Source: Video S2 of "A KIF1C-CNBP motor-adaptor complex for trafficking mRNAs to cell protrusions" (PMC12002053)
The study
The authors ask how certain mRNAs are delivered to the protrusions of migrating mammalian cells, and which RNA-binding proteins and motors are involved.

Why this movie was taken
It is one of a set following single reporter mRNAs in live NIH/3T3 mouse fibroblasts treated with control siRNA or siRNA against the RNA-binding protein CNBP or the kinesin KIF1C; which treatment this cell had is not certain. The reporter carries the NET1 5' UTR, coding sequence and 3' UTR plus 24 MS2 hairpins, bound by MCP-Halo with a nuclear localization signal and labelled with a fluorescent Halo ligand. Left panel: Halo signal (green); cytoplasmic spots are individual mRNAs, and nuclear signal is excess coat protein. Right panel: computed tracks (TrackMate) of the same field accumulating over time, colour-coded by total displacement. Spinning disk, 6.66 frames per second for about 60 s; clock printed in seconds. Scale bar 5 µm.

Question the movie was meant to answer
How do individual reporter mRNAs move in the cytoplasm over one minute under this siRNA treatment?

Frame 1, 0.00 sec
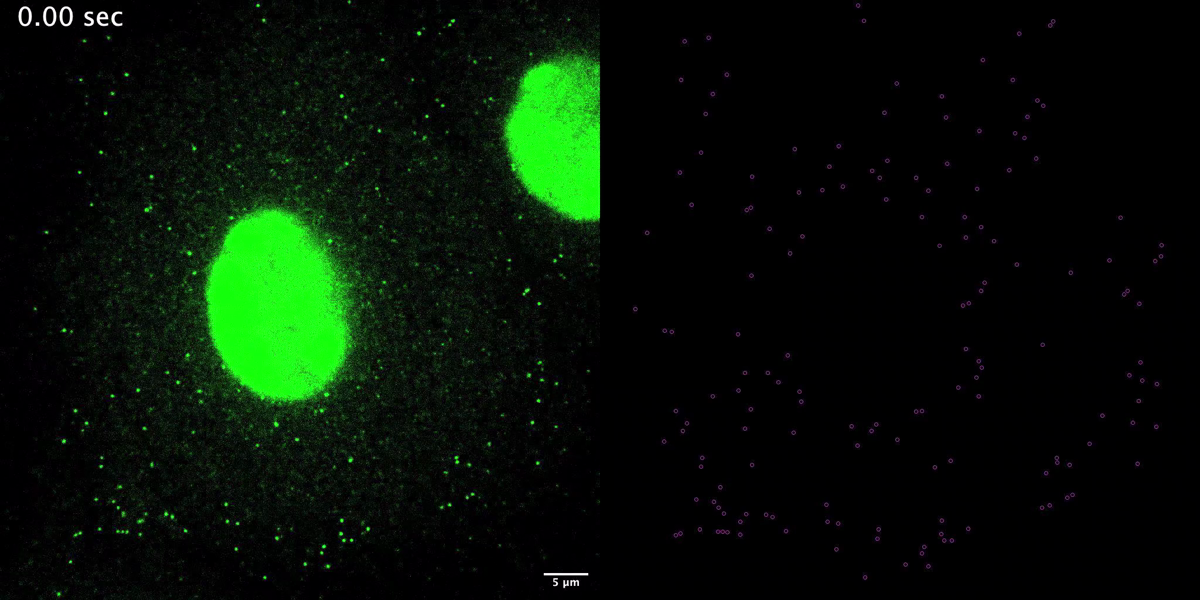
This fibroblast has already exported many NET1 reporter mRNAs, and a large share of them sit far from the nucleus, which is where this transcript normally accumulates. In other work, NET1 mRNA, which encodes a RhoA activator, reaches protrusions through GA-rich sequences in its 3' UTR and KIF1C, a kinesin that walks toward microtubule plus ends, mostly out at the periphery. CNBP is an RNA-binding protein that could link such a transcript to its motor. Losing either one should leave mRNAs diffusing or stalled, with fewer long, straight runs.

Each cytoplasmic spot is probably a single mRNA whose 24 hairpins have gathered enough MCP-Halo to outshine the faint haze of unbound coat protein. The nuclear localization signal keeps most spare coat protein in the nucleus, so both nuclei saturate and any transcription sites inside are hidden. Spots are sparse beside the central nucleus but crowd into a loose arc toward the lower cell margin, with more along both flanks, although the cell edge itself is unlabelled and some spots may belong to the neighbour.

This distribution reflects hours of past transport, anchoring and decay, so it cannot identify the siRNA. The tracking panel holds only starting positions, with no movement measured yet.

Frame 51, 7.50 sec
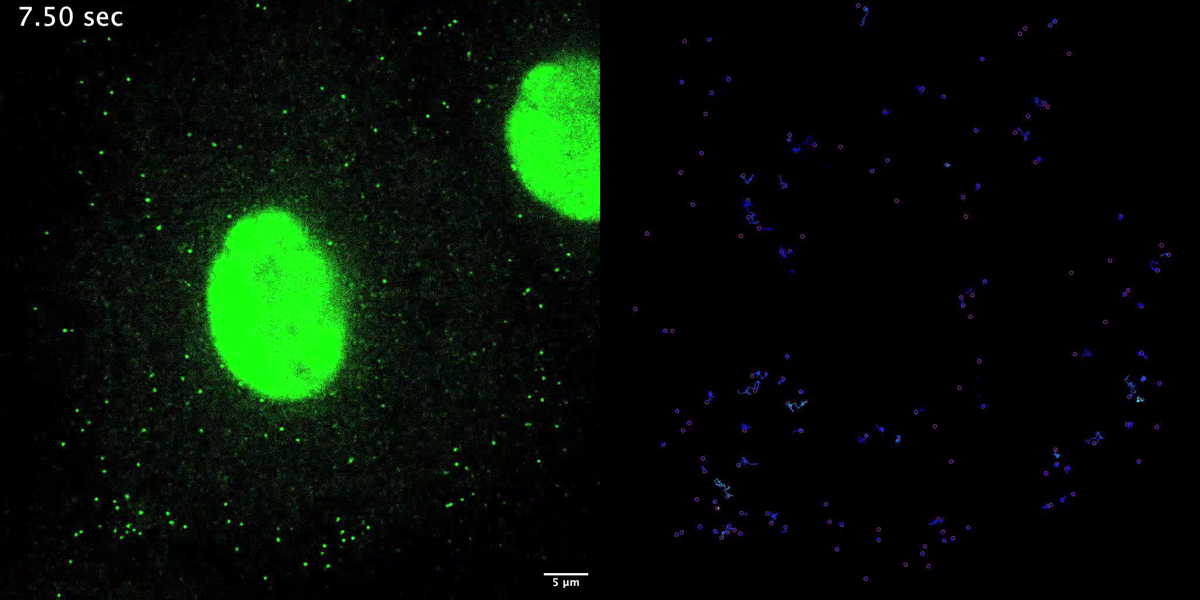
Over these 7.5 seconds most trackable NET1 mRNAs jiggle locally or hold still, and none makes a long, straight run. Many spots in the lower peripheral arc remain almost where they began, as expected if they are anchored or caged by dense cytoskeleton. More mobile mRNAs, mainly between the nucleus and the left margin and along the right flank, trace crumpled paths only about 1 to 3 µm across. Such turning paths suggest hindered diffusion. One short, straighter path at the upper margin could be a brief motor-driven step, but is too short to tell from chance.

A cargo pulled steadily at about 1 µm/s, a typical kinesin speed, would cover roughly 7 µm here. Transport bouts are often rare, however, so their absence does not yet reveal the siRNA. Several perinuclear starting marks have no surviving track, probably because faster mRNAs left focus or could not be linked, so the tracks favour slow, peripheral molecules.

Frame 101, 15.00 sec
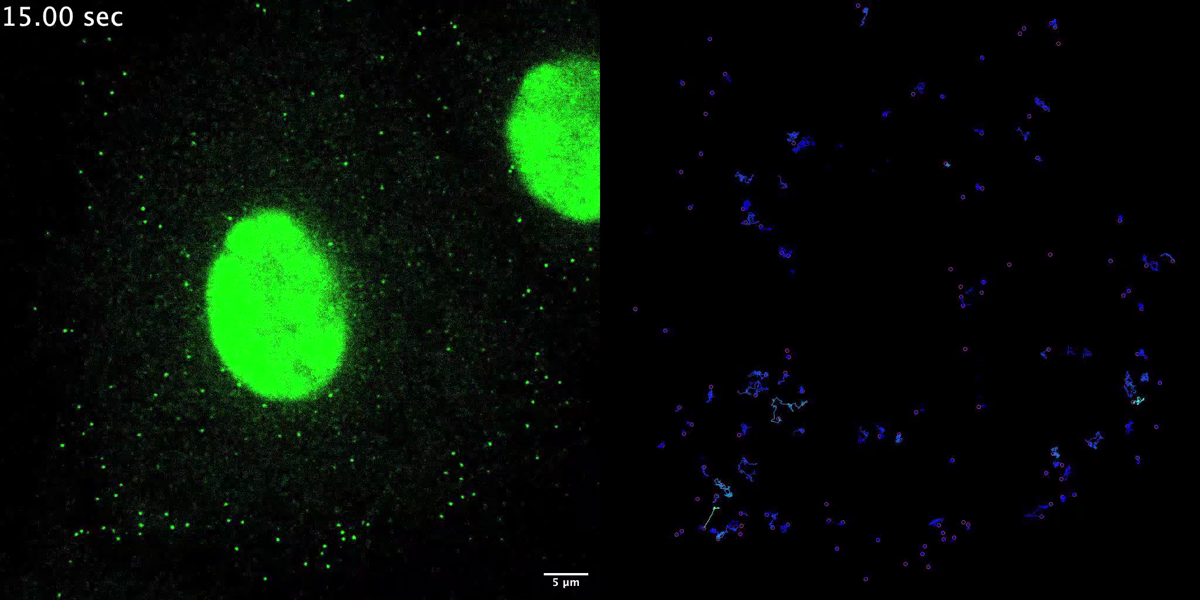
One NET1 mRNA in the lower-left peripheral cluster now makes the first clear motor-like run. It had drifted less than half a micron in 13 seconds, then left its place and ran about 2.7 µm outward, away from the nucleus, between 13.2 and 15 s. That is about 1.5 µm/s with peaks near 2, within reach of a kinesin such as KIF1C, and the switch from standing still to a straight path fits a particle engaging a microtubule. The neighbour that wanders within about 2 µm beside its starting point stays a separate spot throughout, so a tracking jump is unlikely.

A second mRNA, at the right margin below the neighbouring nucleus, starts to move at about 14.2 s and covers nearly 2 µm by 15 s. The tracking panel does not draw it, and it emerges among faint spots, so its starting point and its cell are uncertain.

Near the lower right margin another mRNA slides about 2.4 µm along the arc, then turns back at about 13 s, more like diffusion. One below and left of the nucleus extends a bent path to about 4 µm, as in hindered diffusion. Most peripheral mRNAs remain confined. Two runs neither identify the siRNA nor show that transport is intact.

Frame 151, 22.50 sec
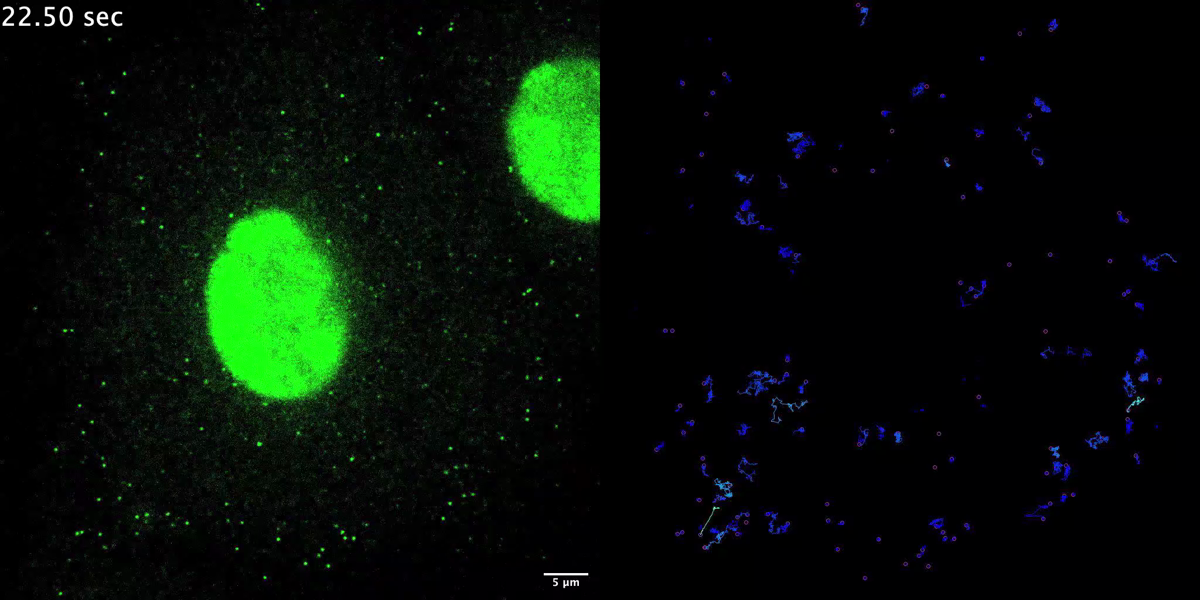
The NET1 mRNA that ran outward in the lower-left cluster brakes and stays where it stopped. It creeps about 0.7 µm further, half of that within a second of 15 s, for a total near 3.4 µm, and is then almost immobile. The molecule remains visible, so it was not lost: it has paused on its microtubule, come off and been caught, or been captured at the periphery.

The mRNA at the right margin keeps going. It covers about 3 µm more by 18 s, with a pause of almost a second on the way, and stops about 4.5 µm from where it set out. It then moves no more than a fraction of a micron. Two mRNAs therefore show the same sequence of run and arrest, which would place cargo at the edge if the arrest is capture.

Other mRNAs move less. One on the lower right flank creeps along the arc to about 2 µm, and another at the upper right bends through a similar distance; both fit hindered diffusion or short steps.

Most peripheral mRNAs barely move. A close group on the right flank and a pair at the far left margin hold their spacing for seconds, more like tethering than free diffusion. Anchoring and infrequent transport could occur under any of the siRNAs.

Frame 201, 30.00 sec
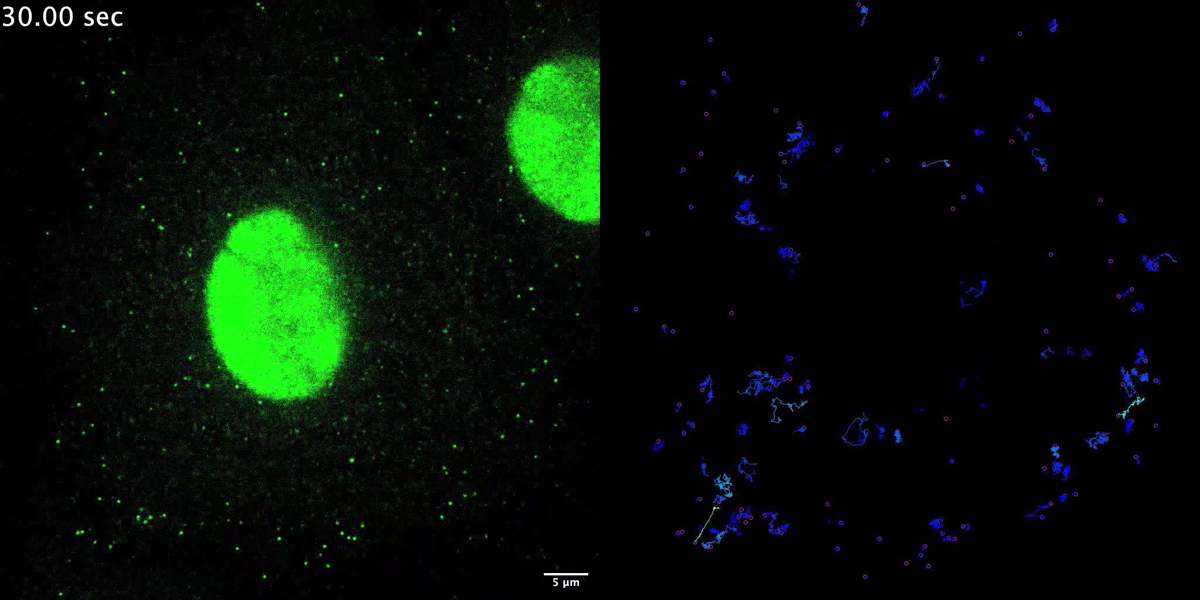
Two NET1 mRNAs now make fairly straight moves away from places where they had lingered. One near the upper margin kept within its tangle until about 26 s, then moved outward, relative to the central nucleus, by about 3 µm in 3 to 4 s. Another, between the two nuclei, held almost still, shifted about 2.7 µm between 27 and 28.8 s and stopped as abruptly. It ran sideways, not clearly toward a periphery. Both speeds, about 1 to 1.5 µm/s, fit short microtubule-based bursts, although the path cannot name the motor.

Just below the nucleus, one mRNA closed a 3 µm loop. Its return leg was fairly straight, nearly 3 µm toward the nucleus in little over a second from about 25 s, so that part could be a brief inward run, perhaps by dynein; the rest looks like fast diffusion.

The lower-left runner gained about 1 µm along its old line, mostly after 28.6 s, so its stop was at least partly a pause. On the right flank, one mRNA left its close group at about 24 to 27 s and came to rest more than 1 µm away, so those molecules were not firmly tied to each other. Most peripheral mRNAs remain confined. Occasional bursts do not distinguish the siRNAs without a control comparison.

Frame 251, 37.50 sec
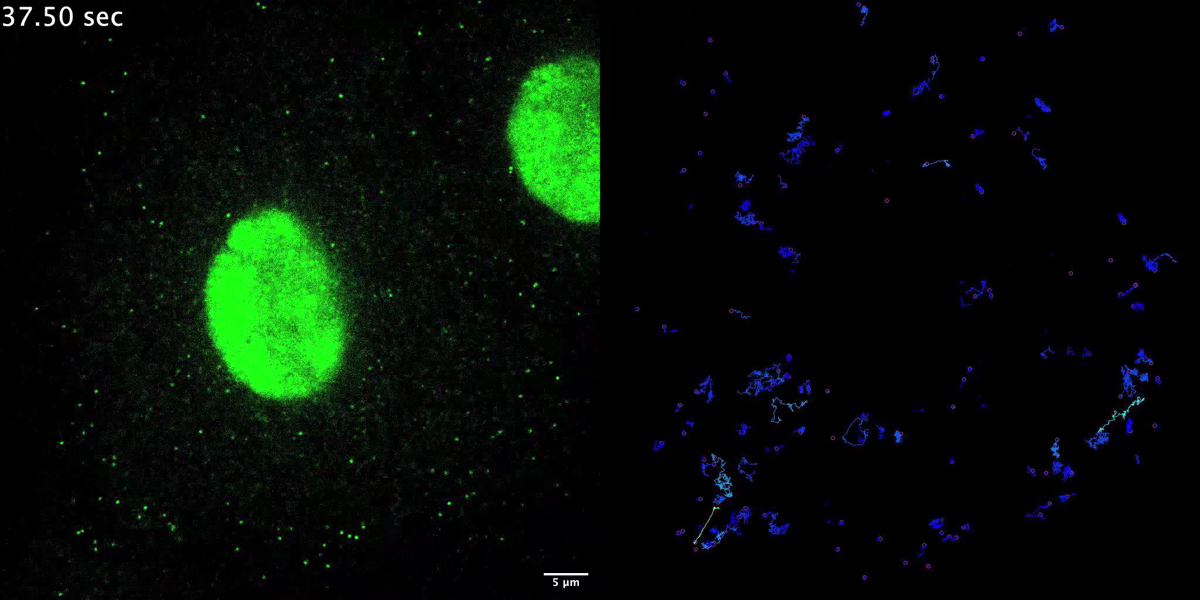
One NET1 mRNA on the lower right flank now has the longest net displacement so far, but it creeps rather than runs. It has moved along the peripheral arc since about 8.5 s and is about 6 µm from its starting point by 37.5 s, an average near 0.2 µm/s. Even its quickest stretch, from about 33 to 35 s, covers only about 1.5 µm, well below the speed of the earlier bursts. Its path is jagged, as in diffusion, yet free diffusion at its measured step size would probably carry it only 2 to 3 µm in that time, so some bias is likely. It could be taking many short motor steps against a tether, or riding a slowly moving organelle; neither is labelled here. Its course is along the arc and somewhat inward, which does not suit simple delivery to the edge.

The lower-left outward runner did not move on, while the tangle beside it spread 2 to 3 µm along the left flank, probably by diffusion. A close pair beside the neighbouring nucleus held its place, consistent with tethering, but on the right flank the two sides of the former close group are now about 2 µm apart on one straight line. No fast directed run is visible in this interval, and none of this identifies the siRNA.

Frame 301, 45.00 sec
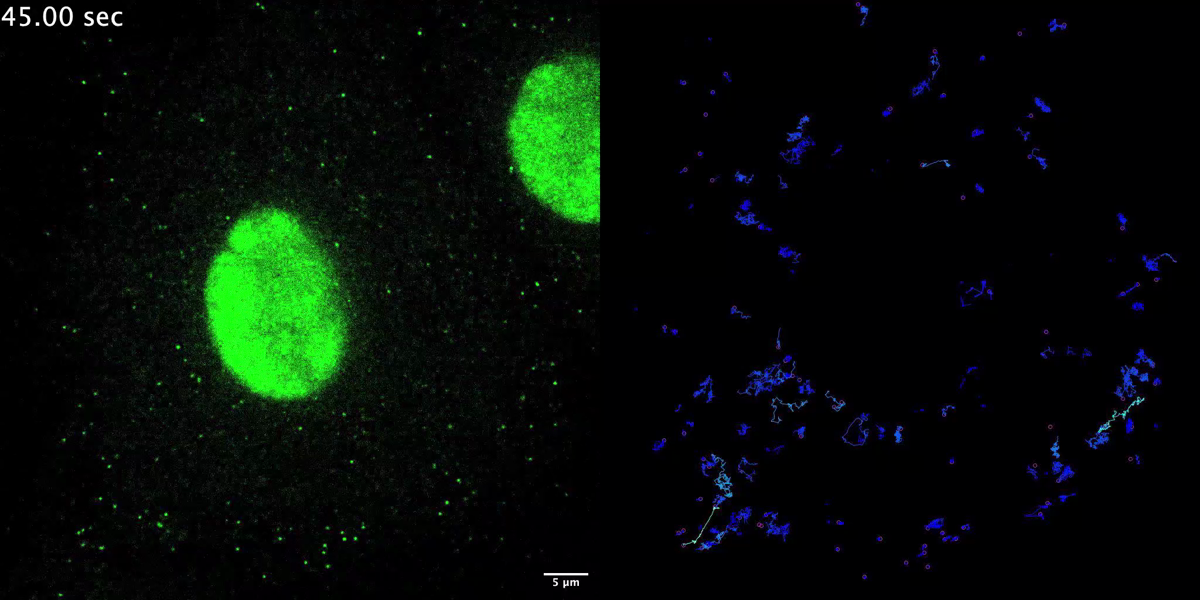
A NET1 mRNA near the left margin makes the fastest move so far and is then held. At about 42.8 s it leaves a position beside another mRNA on the left flank, shoots almost 3 µm along the flank in roughly half a second, turns sharply and covers about 2 µm toward the margin by 44.2 s. It then stays within a small fraction of a micron. Speeds of 2 to 4 µm/s suit a fast kinesin better than diffusion, and the turn could be a switch between crossing microtubules. Only a stub of this move is drawn in the tracking panel, so the tracks miss some of the fastest transport. Its first half second is a smear near a second molecule, so identity there is less certain.

The lower-left runner also moves again. It holds until about 42.5 s, then by 45 s goes a little over 1 µm off its old line toward the left margin, perhaps a motor step or release and diffusion.

Beside and below the left of the nucleus, two mRNAs make short steps of about 1.5 µm, one at about 40 to 41 s and one at about 41 to 42 s.

The creeping right-flank mRNA goes back about 1.3 µm along its own line by 42 s, then forward again, so its motion is not one-way. Most peripheral mRNAs stay confined, and this mixture still fits any of the siRNAs.

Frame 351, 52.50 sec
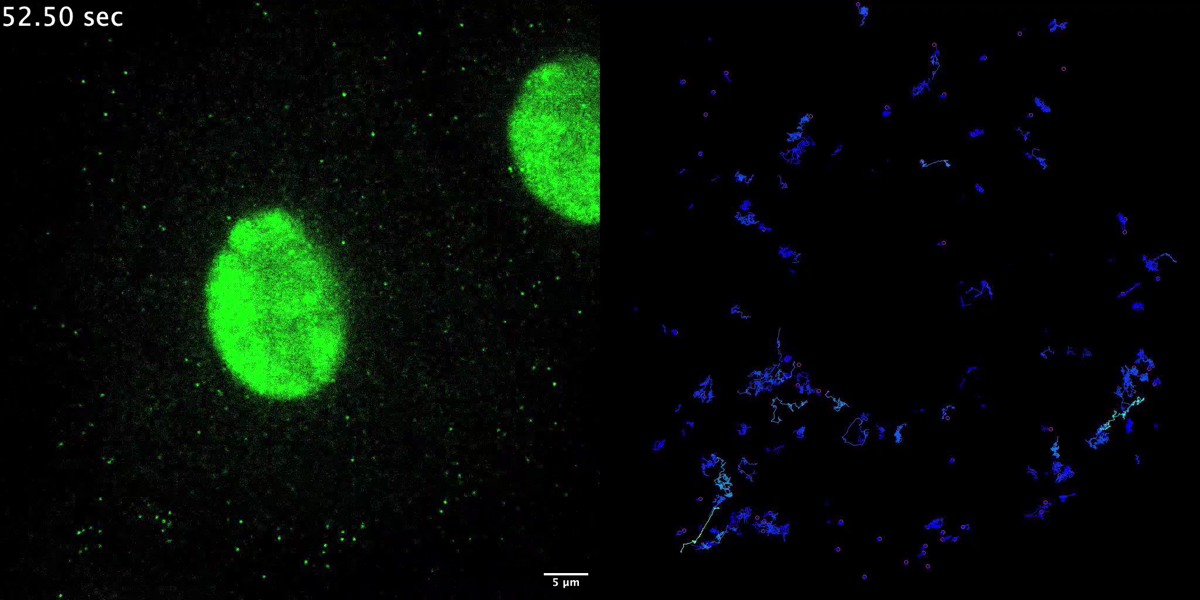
A second NET1 mRNA now runs along the same lower-left line as the first. This is the neighbour that had jiggled beside the first runner's starting point. It leaves at about 48.5 s and travels outward about 3.3 µm in 1.5 s, almost perfectly straight, at about 2.2 µm/s. It stops by 50 s within about half a micron of where the first runner had paused after its own run. Two mRNAs taking one path more than 30 s apart, with the same start and the same stop, is the best evidence here for a fixed track, most probably a microtubule, with an end, crossing or capture site where cargo halts. A kinesin is the likely motor because the run is outward, but none is labelled. The second path lies over the first in the tracking panel, so it is easy to overlook there.

The first runner added a little under 1 µm beyond its turn toward the left margin, mostly in the first two seconds, then stopped. The mRNA between the nuclei stays in view and almost still, so it arrested there.

Two mRNAs just right of the central nucleus shifted less than about 0.5 µm for most of the interval. Confinement is thus not limited to the periphery, and my early suggestion that perinuclear mRNAs were missing from the tracks because they move fast cannot hold for all of them. They could be held by the endoplasmic reticulum, polysomes or cytoskeleton, none of which is labelled here.

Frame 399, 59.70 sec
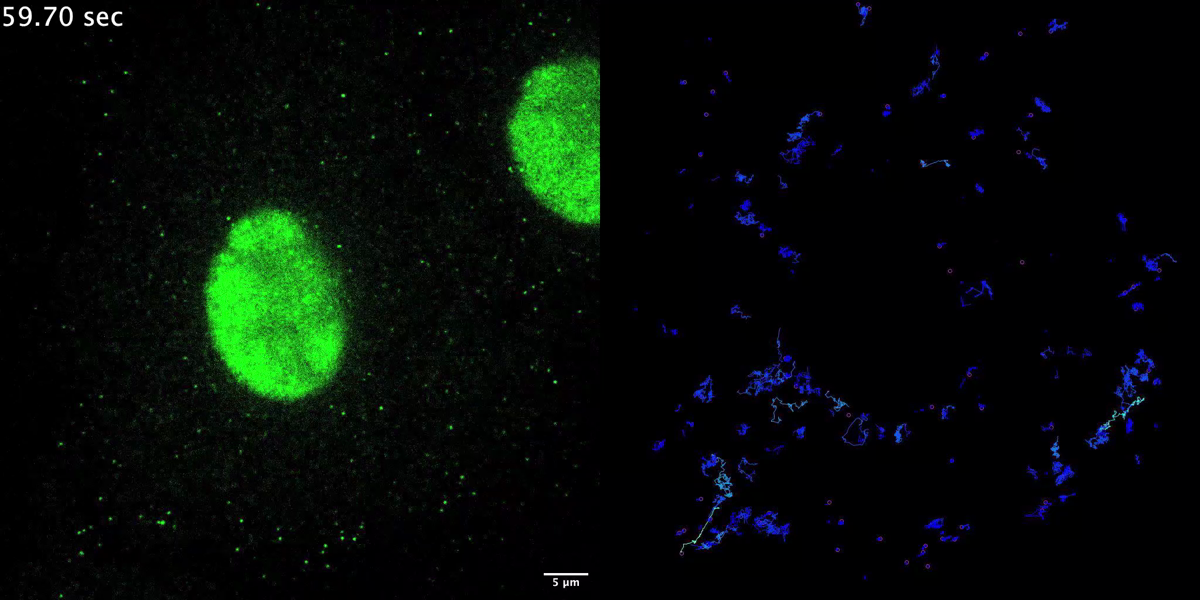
The second lower-left NET1 mRNA now reverses. It had rested near the end of its run until about 53 s, crept back a little, then at about 54 s jumped roughly 1.4 µm inward along the same line in about half a second and stopped again partway. A rapid return on the outward path fits an opposing motor such as dynein on the same microtubule, or recoil of the filament or tether; one step cannot decide.

No long outward run starts in these last 7 seconds. Above the left of the nucleus one mRNA drifts a little over 1 µm, and the upper-margin mRNA that stepped outward around 26 to 30 s wanders by about 1 µm; both fit diffusion. The first lower-left runner and the mRNA between the nuclei hardly move.

Over the whole minute, only about eight mRNAs out of roughly a hundred tracked paths, plus some the tracks miss, made plausible motor-driven bursts, mostly 2 to 4 µm and each followed by an arrest. The peripheral arc hardly changed, so it is probably maintained mainly by retention plus rare, brief transport. In other work, losing KIF1C reduced the long, microtubule-dependent displacements of a NET1 3' UTR reporter (PMC8594469), and CNBP is recruited with KIF1C to such GA-rich sequences (PMC12991119). The scarcity here would fit either loss, but this cell alone cannot show it.

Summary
NET1 mRNAs in this fibroblast sit mainly in a peripheral arc, which hardly changes in a minute and is probably kept by retention plus rare transport. About three quarters of the 7 s stretches I could follow end less than half a micron from where they began. Others, especially between nucleus and left margin, wander 1 to 4 µm along crumpled paths, as in hindered diffusion.

A few make brief, straighter moves that could be motor-driven:
- About 3 µm outward in the lower-left cluster at 13.2–15.3 s, with a short extension near 29 s and a turn by 45 s.
- About 4.5 µm along the right margin at 14.2–18 s, not drawn by the tracker.
- Nearly 3 µm toward the nucleus, the return leg of a loop, from about 25 s.
- About 3 µm outward near the upper margin at 26–30 s.
- About 2.7 µm sideways between the nuclei at 27–28.8 s.
- A step of about 1.5 µm just left of the nucleus at 40–41 s.
- Almost 5 µm in two legs on the left flank at 42.8–44.2 s.
- About 3.3 µm outward at 48.5–50 s on the first runner's line, with a 1.4 µm return at 54 s.

Speeds of mostly 1–2 µm/s, briefly up to 3–4, fit microtubule motors, in other work KIF1C for this transcript (PMC8594469), but neither motor nor microtubule is visible. Most bursts end in arrest while the mRNA stays in view. Another mRNA creeps about 6 µm along the right flank at only 0.2 µm/s and then goes back and forth. Bleaching, seen as nuclear dimming, may hide fainter mRNAs late on.

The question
Under this siRNA, most reporter mRNAs jiggle in place or diffuse over short distances, and only about eight make plausible directed bursts, mostly of 2–4 µm. Confinement clearly dominates. Another cell from the same set, with mRNAs crowded at its protrusion tips, makes runs of up to about 10 µm at about 3 µm/s. Counted the same way for straight bursts over 2 µm, it makes them about four times as often per tracked time (3.7 against 0.8 per 1000 s of track); a third cell resembles this one (1.1). This cell is therefore more likely a knockdown than a control, but with one cell per movie and unlabelled treatments that is an inference, and it cannot separate CNBP from KIF1C loss. Tracking favours slow mRNAs in all three.

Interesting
1. Two mRNAs ran along the same lower-left line 35 s apart, from the same start to nearly the same stop, and the second then jumped partway back. They probably used one microtubule with a defined stopping site, served by motors of both directions. I am fairly sure of the shared path, unsure of the motors. Labelled microtubules with KIF1C or dynein acutely inhibited would test this.

2. mRNAs between the nucleus and left margin are more mobile than many in the lower arc. Cytoplasm near the margin may be denser or richer in anchors. Confidence is moderate, because fast mRNAs are undersampled. Inert genetically encoded particles and a non-localizing MS2 mRNA would separate crowding from specific capture.

3. A close pair at the lower-left margin keeps its spacing for the whole minute, whereas a close group on the right flank spreads to about 2 µm along one straight line. Some neighbours may share an anchor, others only a filament. The motions are clear, the cause is not. Two-colour NET1 reporters, with actin or microtubules depolymerized, would test the tether.

